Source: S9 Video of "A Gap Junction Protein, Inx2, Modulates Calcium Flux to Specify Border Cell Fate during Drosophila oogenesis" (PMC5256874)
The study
The authors ask whether the gap junction protein Innexin 2 has a role in how some somatic follicle cells of the Drosophila egg chamber become border cells, a migrating group. An egg chamber is a layer of follicle cells around 16 germ line cells. Part of the work films calcium in live egg chambers.

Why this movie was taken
It is the before-treatment control for a drug test with U-73122, an inhibitor of phospholipase C; the same chamber was filmed again after 15 min in 5 µM drug. Genotype c306-Gal4; UAS-GCaMP6: the driver is strongly expressed in anterior follicle cells, and the sensor (green) is brighter when free calcium is higher. No drug is present here. Panels: top left, GCaMP6; top right, Nomarski (transmitted light); bottom left, merge; bottom right, empty. Confocal, about 5 s per frame; printed clock 0.0 to 385.1 s. Scale bar 50 µm.

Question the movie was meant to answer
Without the drug, does the calcium signal in the follicle cells change over time, and if so where and when?

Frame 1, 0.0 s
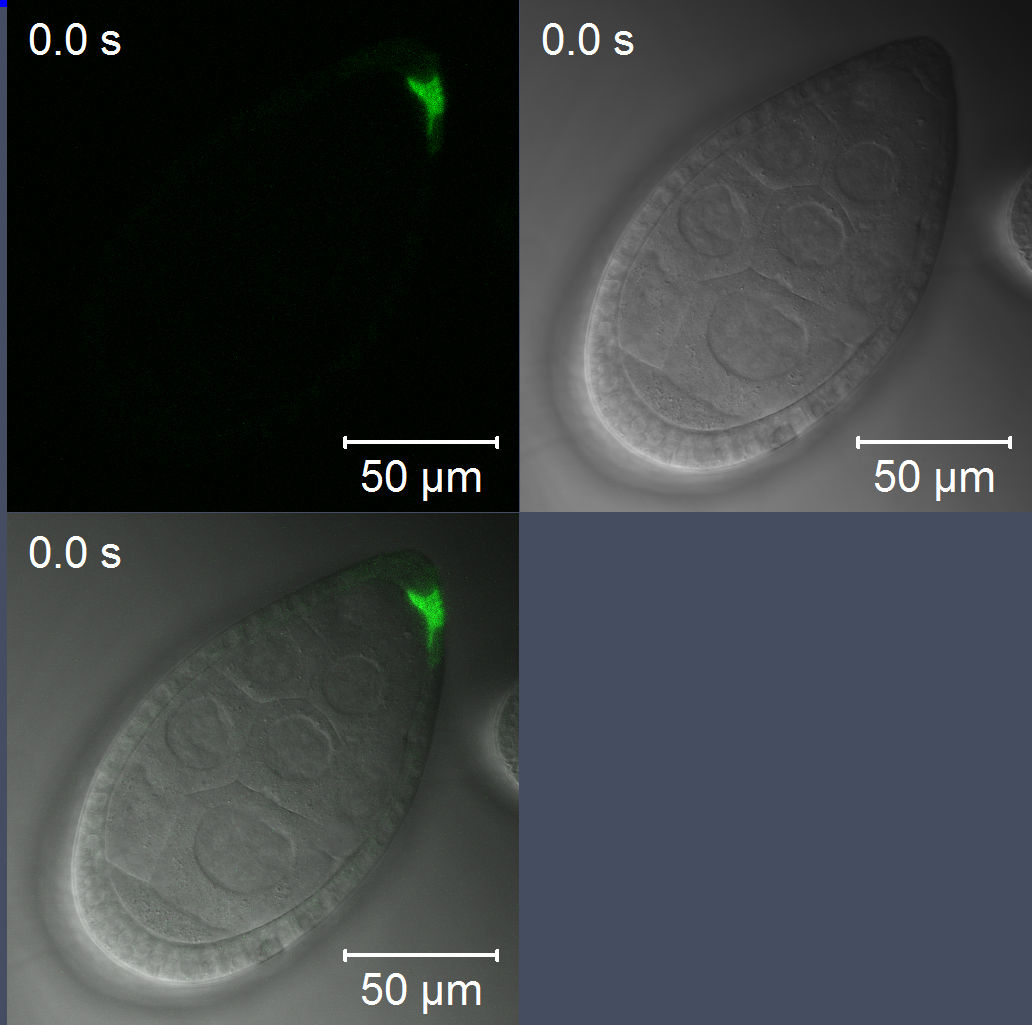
This egg chamber is a germline cyst wrapped in a follicular epithelium. Nurse cells with large polyploid nuclei fill most of it, and they supply the small oocyte wedged at the posterior end, where the follicle cells are tall. Toward the pointed anterior the epithelium thins. No migrating cluster is visible among the nurse cells, so the chamber is probably around stage 8, near the time when anterior polar cells send JAK/STAT signals that turn some neighbours into border cells.

Follicle cells can raise cytosolic calcium when phospholipase C makes IP3, which opens release channels on the endoplasmic reticulum. Pumps then clear it, and gap junctions can let IP3 or calcium pass between neighbours. This drug-free recording shows the chamber's own calcium behaviour, against which phospholipase C inhibition will be judged.

At the start, one follicle cell, or a few adjoining ones, beside the anterior tip gives a strong GCaMP6 signal that tapers along the flank, while neighbours around the tip are only faint. Such a sharp difference suggests locally high calcium, but one frame cannot exclude uneven sensor expression. The dim posterior epithelium and germline say little, because c306 drives strongly mainly in anterior cells. A later rise or fall would settle this.

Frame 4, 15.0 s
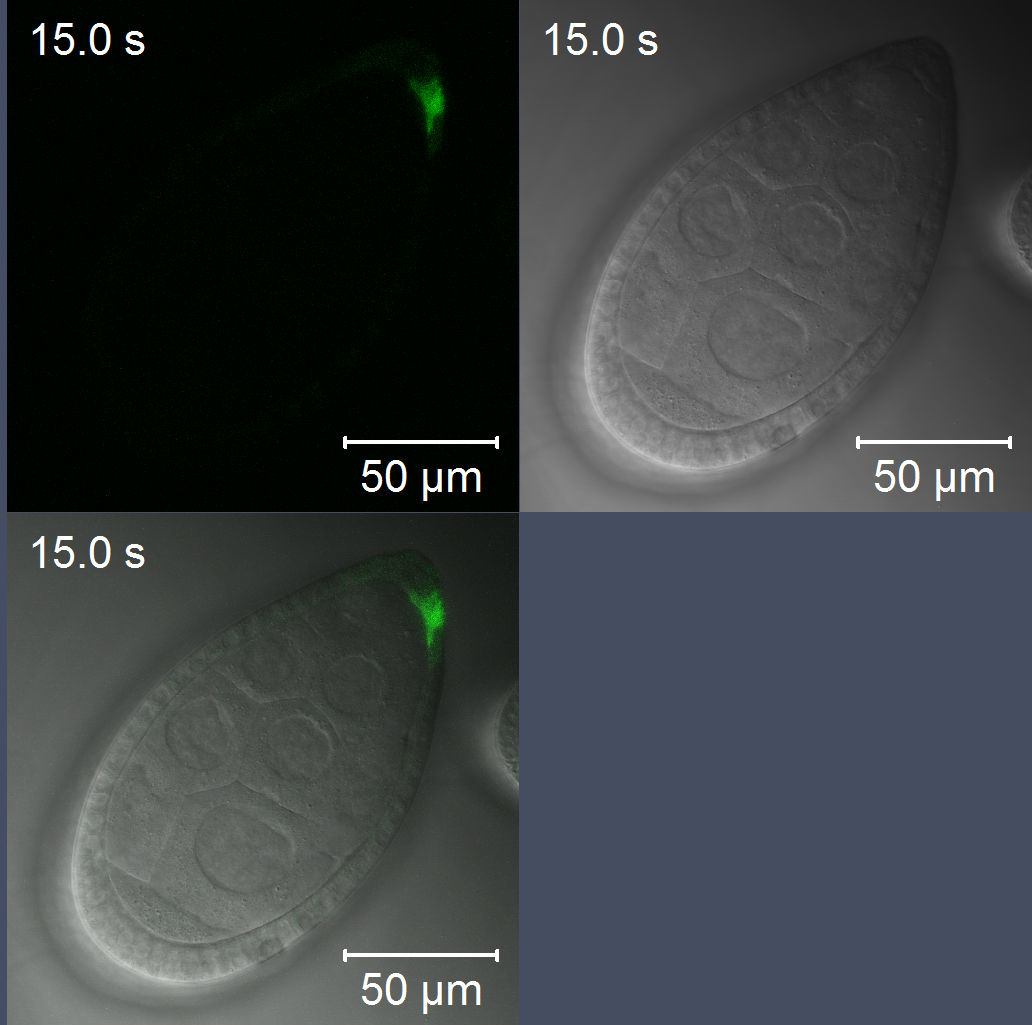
The bright follicle cell, or small group, beside the anterior tip loses calcium unevenly. In the part reaching inward toward the nurse cells the GCaMP6 signal falls to about a third within 15 s, the core along the flank loses only about a fifth, and the narrow limb running posteriorly even gains slightly. The sensor protein cannot be lost this fast, so uneven expression alone no longer explains the bright spot. Pumps returning calcium to the endoplasmic reticulum or out of the cell probably outpace release near the tip, while release or calcium spread still keeps up farther along the flank. This could be one cell with uneven release, or two adjoining cells out of step. Nurse cell outlines hold still, which makes movement or a focus shift unlikely, and bleaching would not dim one part while another brightens.

The faint follicle cells capping the tip do not brighten over the same 15 s. Nothing seen here therefore shows calcium passing from the bright cell into the cap, although exchange too small for the sensor to detect remains possible.

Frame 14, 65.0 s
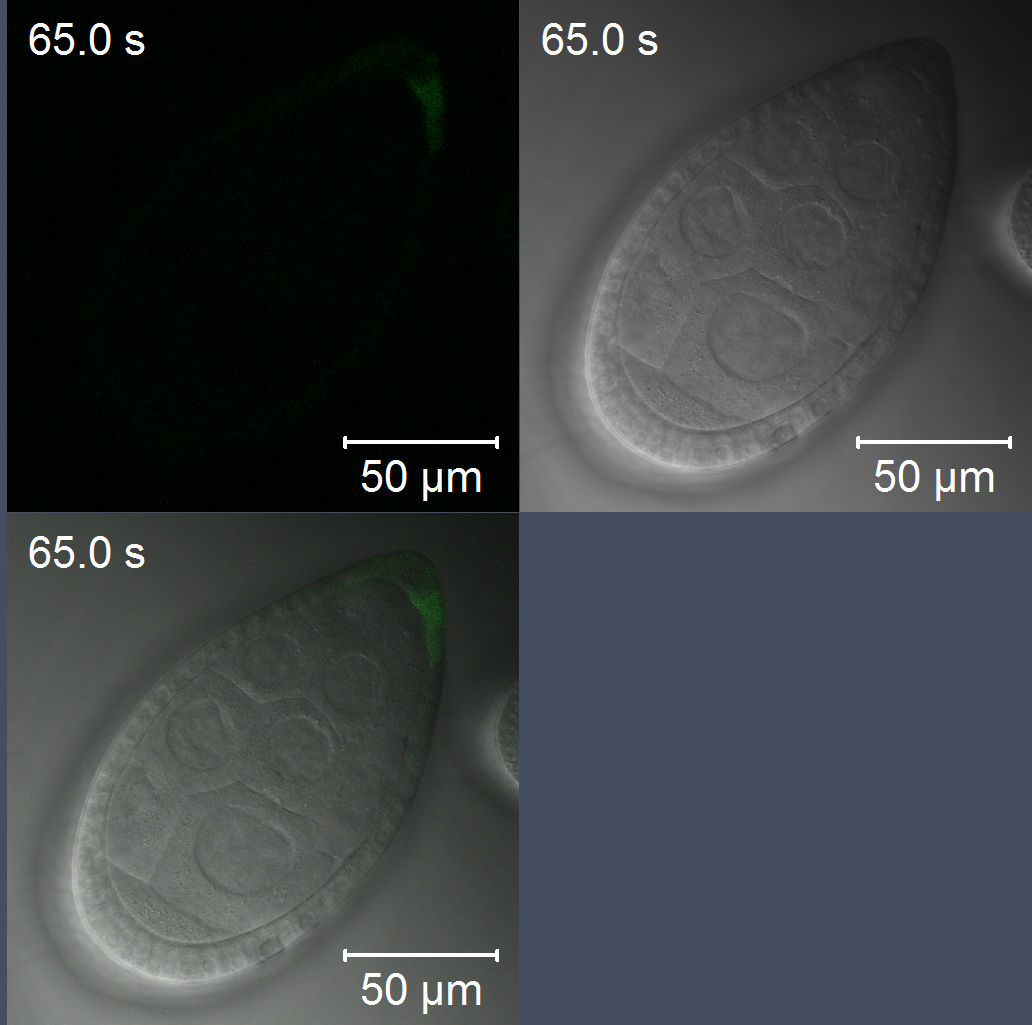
The bright follicle cell or small group beside the anterior tip ends its calcium elevation, but not by a steady decline. The upper part that had dimmed by 15 s recovers by 25 to 30 s and stays high to about 40 s, while the narrow posterior limb keeps climbing slowly to about 50 s. Then all parts fall together: the core loses about three quarters of its GCaMP6 signal between 50 and 65 s, although it is still nearly three times as bright as the tip cells.

The re-rise probably means that store release was renewed near the tip, perhaps by IP3 receptors reopening, before pumps won. The late fall, steep and shared by all parts, suggests that release stopped while clearance continued. This movie does not show whether phospholipase C drove it.

With the peak gone, the flank and tip cells look more alike, so most of the earlier contrast was calcium, not sensor amount. The tip cells stay faint and show no matching peak, which gives no support to a wave passing into them. Some low-level coupling remains possible.

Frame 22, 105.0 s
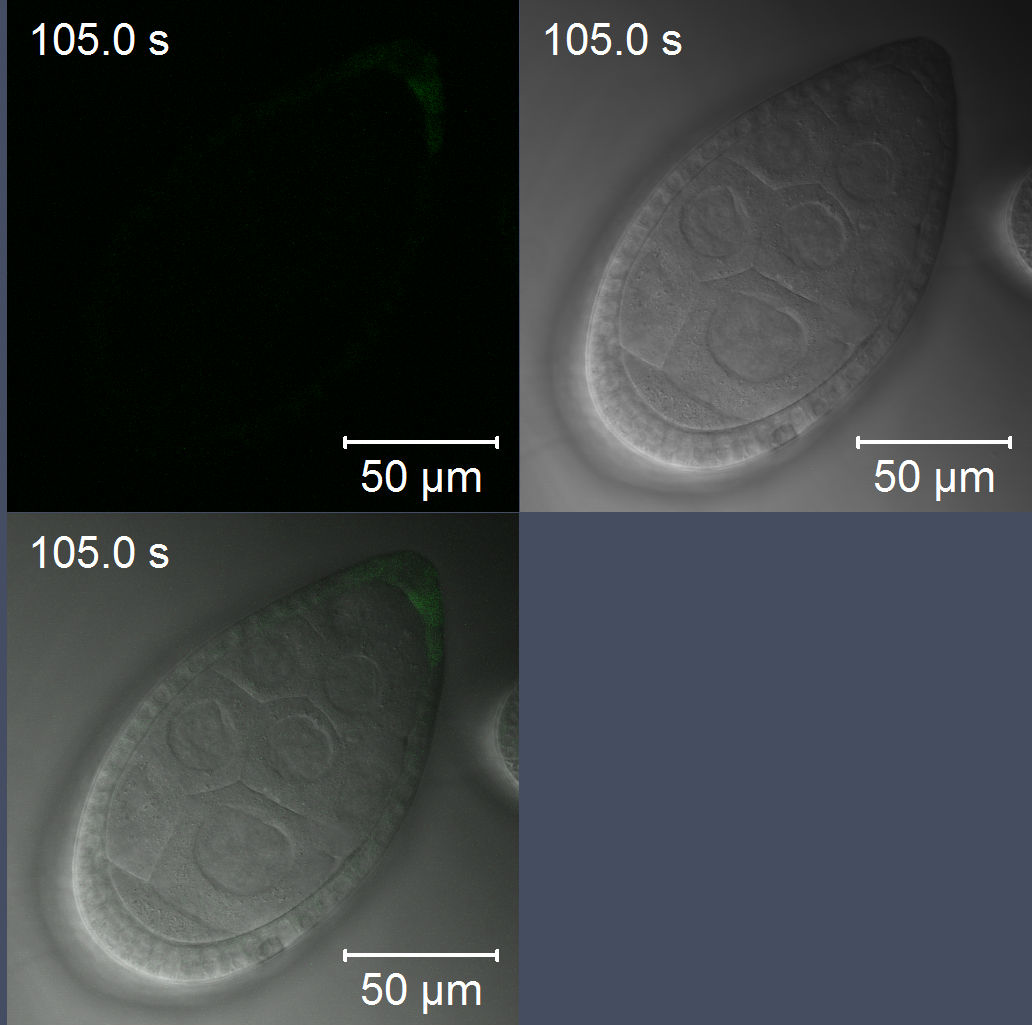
A second, separate calcium release occurs in a follicle cell on the opposite shoulder of the tip, about 30 µm from the tip's flank side. Its GCaMP6 signal rises more than fivefold within one 5 s frame, peaks at 75 s over a patch about 8 µm wide, has halved by 80 s and is back near its neighbours' level by 85 to 90 s. A strip of the cap next to it brightens slightly at the same moment, but the middle of the cap and the tip do not brighten in sequence.

Such a quick, complete spike suggests that local IP3 receptors opened together and closed within seconds, after which pumps cleared the calcium. It is much weaker and shorter than the flank's first episode, and no wave links the two. IP3 spreading below the sensor's detection remains possible, so a shared trigger is not excluded.

Meanwhile the flank cell or small group settles toward a low level: its signal declines only slowly from 65 to 105 s, with no second peak. Pumps probably now roughly balance a small leak from the stores, and slow calcium unbinding from the sensor may add little to a tail this long. Anterior cells therefore differ in both the timing and the duration of their signals.

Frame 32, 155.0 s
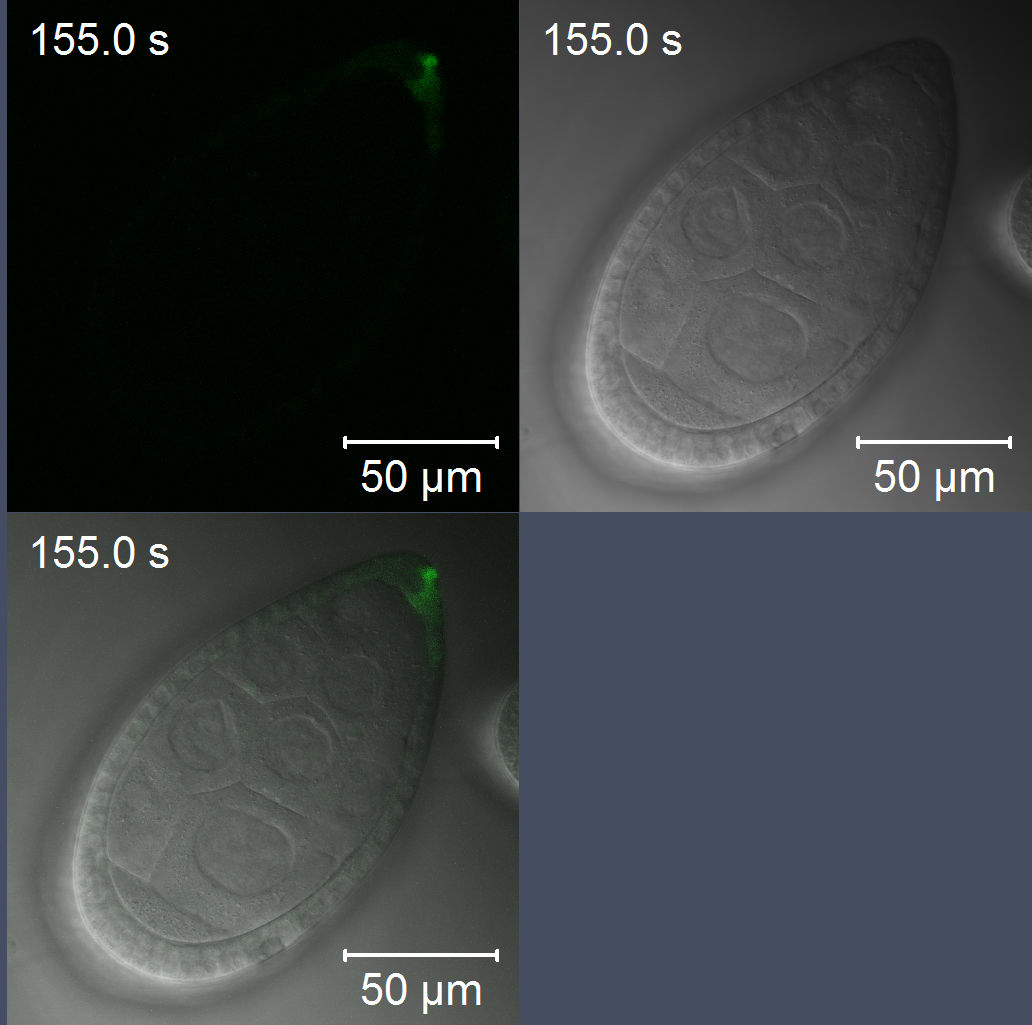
A new calcium release begins in a small cell, or part of one, at the anterior tip, and spreads only a short way toward the flank. The anterior cells stay near their low level until 140 s. By 145 s a compact spot about 5 µm across has become more than six times brighter. At 150 s the narrow strip between this spot and the flank brightens too, and the tip-facing edge of the flank cell rises with it. The rise shrinks with distance: the main body of the flank, which carried the first episode, gains less than a fifth by 155 s, and its far end gains nothing.

The abrupt onset suggests regenerative store release, with calcium helping to open more IP3 receptors. The delay of one frame and the fading with distance fit IP3 or calcium moving a few micrometres, either through gap junctions or along a process of the same cell, without setting off a full release in the flank. A shared trigger with different delays remains possible, and the cells toward the opposite shoulder do not join in. The small source could be a polar cell, but no marker identifies it.

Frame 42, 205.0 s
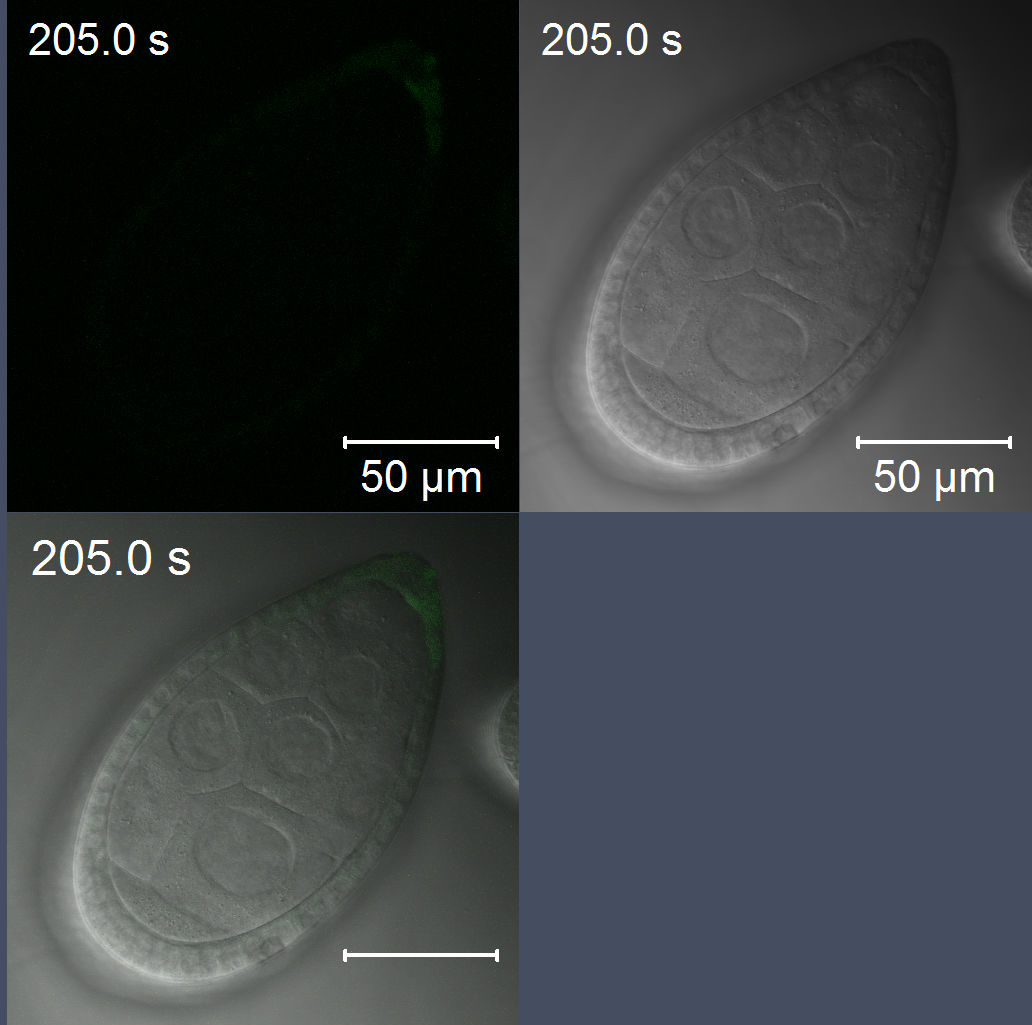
The tip cell's calcium falls, flares again and then returns to a low level. By 160 s the strip toward the flank is most of the way back to rest, while the compact tip spot drops to about half its peak by 165 s. At 175 s the spot rises again by about 60% within one frame, about 30 s after its first onset, and then fades by 180 to 190 s. The same small cell therefore can release calcium twice in quick succession without the drug, which suggests that its stores were not emptied and that its IP3 receptors recovered within seconds.

This second flare stays in the spot. The strip shows only the little extra light expected from so bright a neighbour, and the main body of the flank stays at its low level. Passage toward the flank is therefore not automatic: the smaller flare may have made too little IP3 or calcium to cross. Gap junction passage in the first flare remains possible but unproven.

The flank stays faintly above much of the cap at 205 s, the tip keeps a slight residue, and the opposite shoulder shows no distinct peak.

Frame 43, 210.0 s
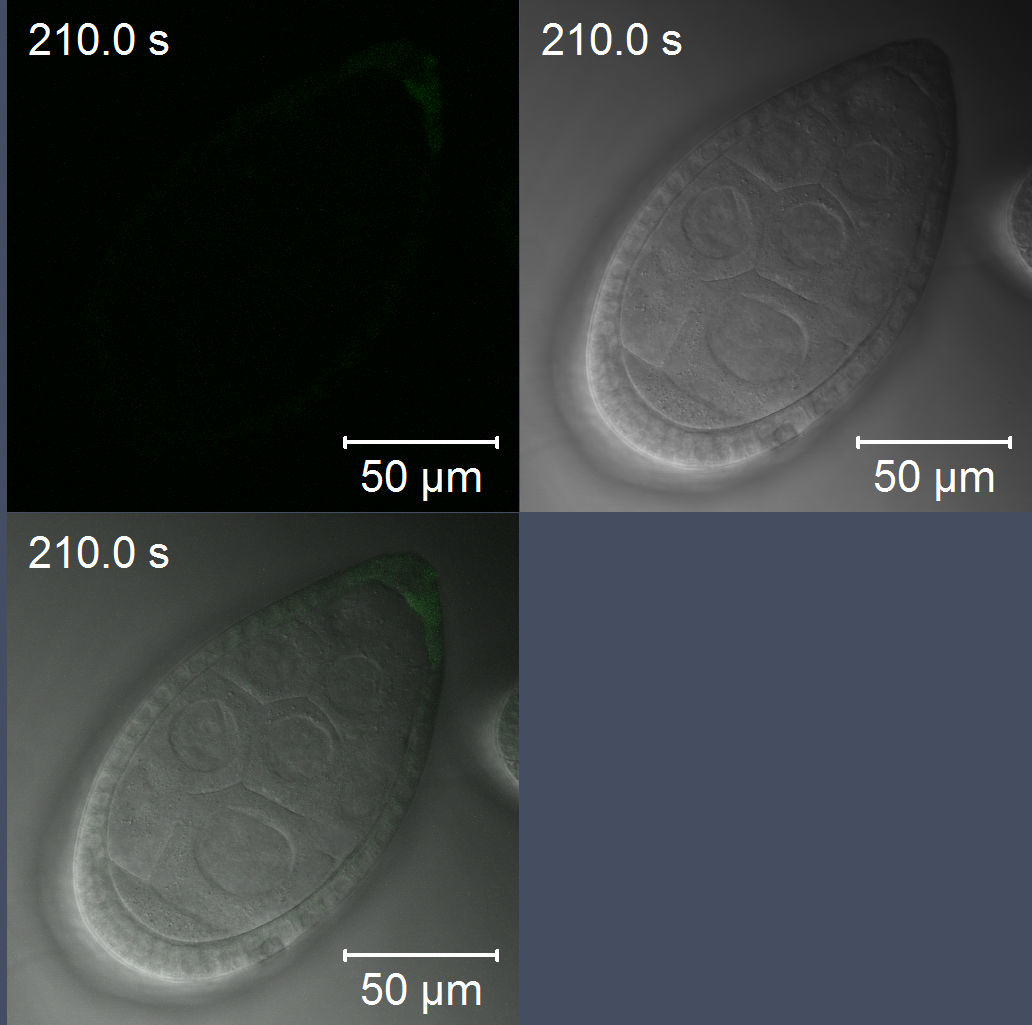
The anterior follicle cells stay between calcium episodes over these 5 s. At the tip, the slight residue left where the compact spot had been dims a little further, so pumps are probably finishing its clearance and no new release has started. The flank cell or small group keeps its modest GCaMP6 excess above most of the cap, and the opposite shoulder shows no new peak.

A store release like the one at the tip, which was bright within about 5 s, would probably have shown by now. The steady low signal suggests that leak and pumping are roughly balanced, perhaps while stores refill or IP3 receptors recover. The flank's remaining excess could be slightly higher resting calcium or more sensor protein, and this interval cannot separate them.

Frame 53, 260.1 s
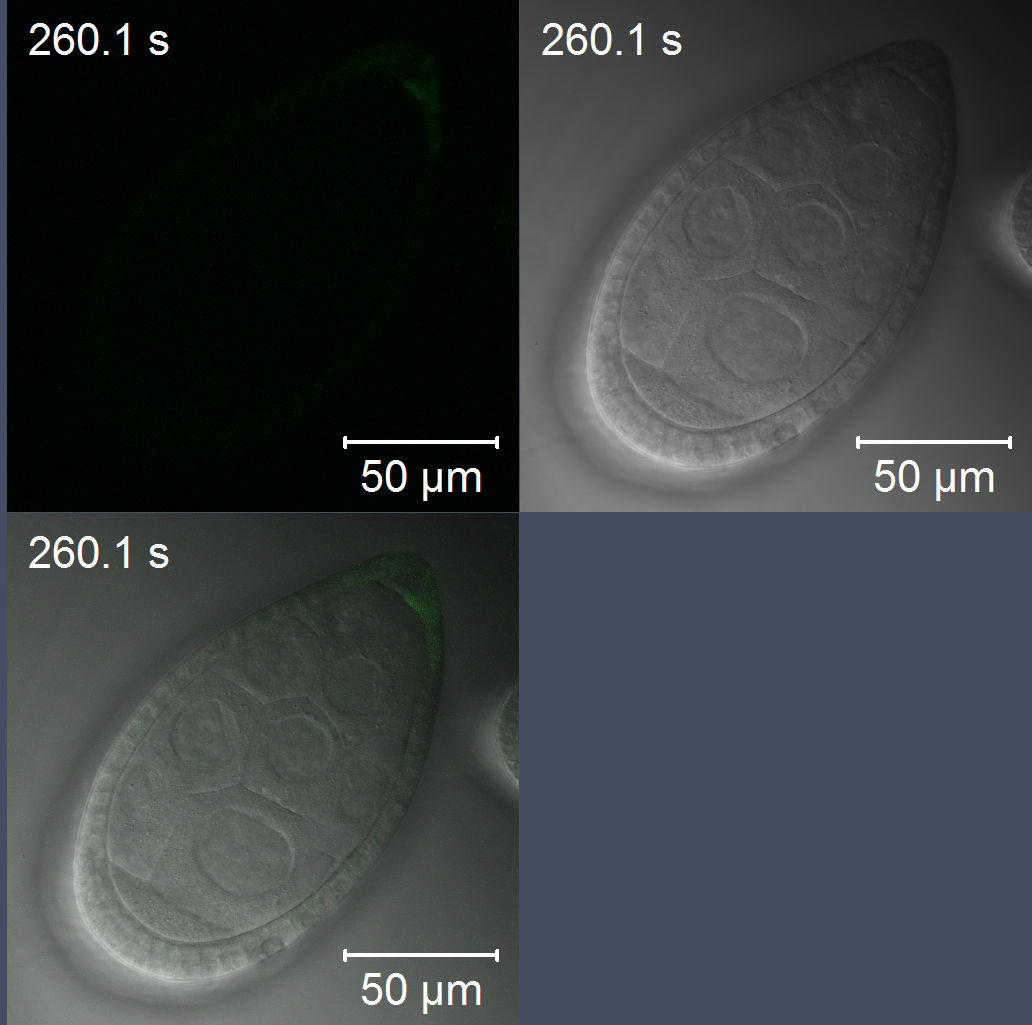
The anterior follicle cells remain between calcium releases for another 50 s. The last residue of the tip spot is gone by about 220 s, the flank cell or small group holds its modest GCaMP6 excess, and the tip and opposite shoulder show no distinct peak. Differences across the cap are within flicker. Even a spike as brief as the shoulder's, which filled two or three frames, would have been seen, though one shorter than the 5 s frame interval could be missed.

Because the flank signal shows hardly any decay over this time, its excess is unlikely to be calcium still being cleared. Higher resting calcium, more sensor or a thicker cell within the optical section is more likely.

The whole anterior epithelium was similarly quiet for about a minute between the shoulder spike and the tip's first flare, so silence this long is normal here without the drug. Stores may be refilling or IP3 may be below threshold, and the drug comparison must allow for such pauses.

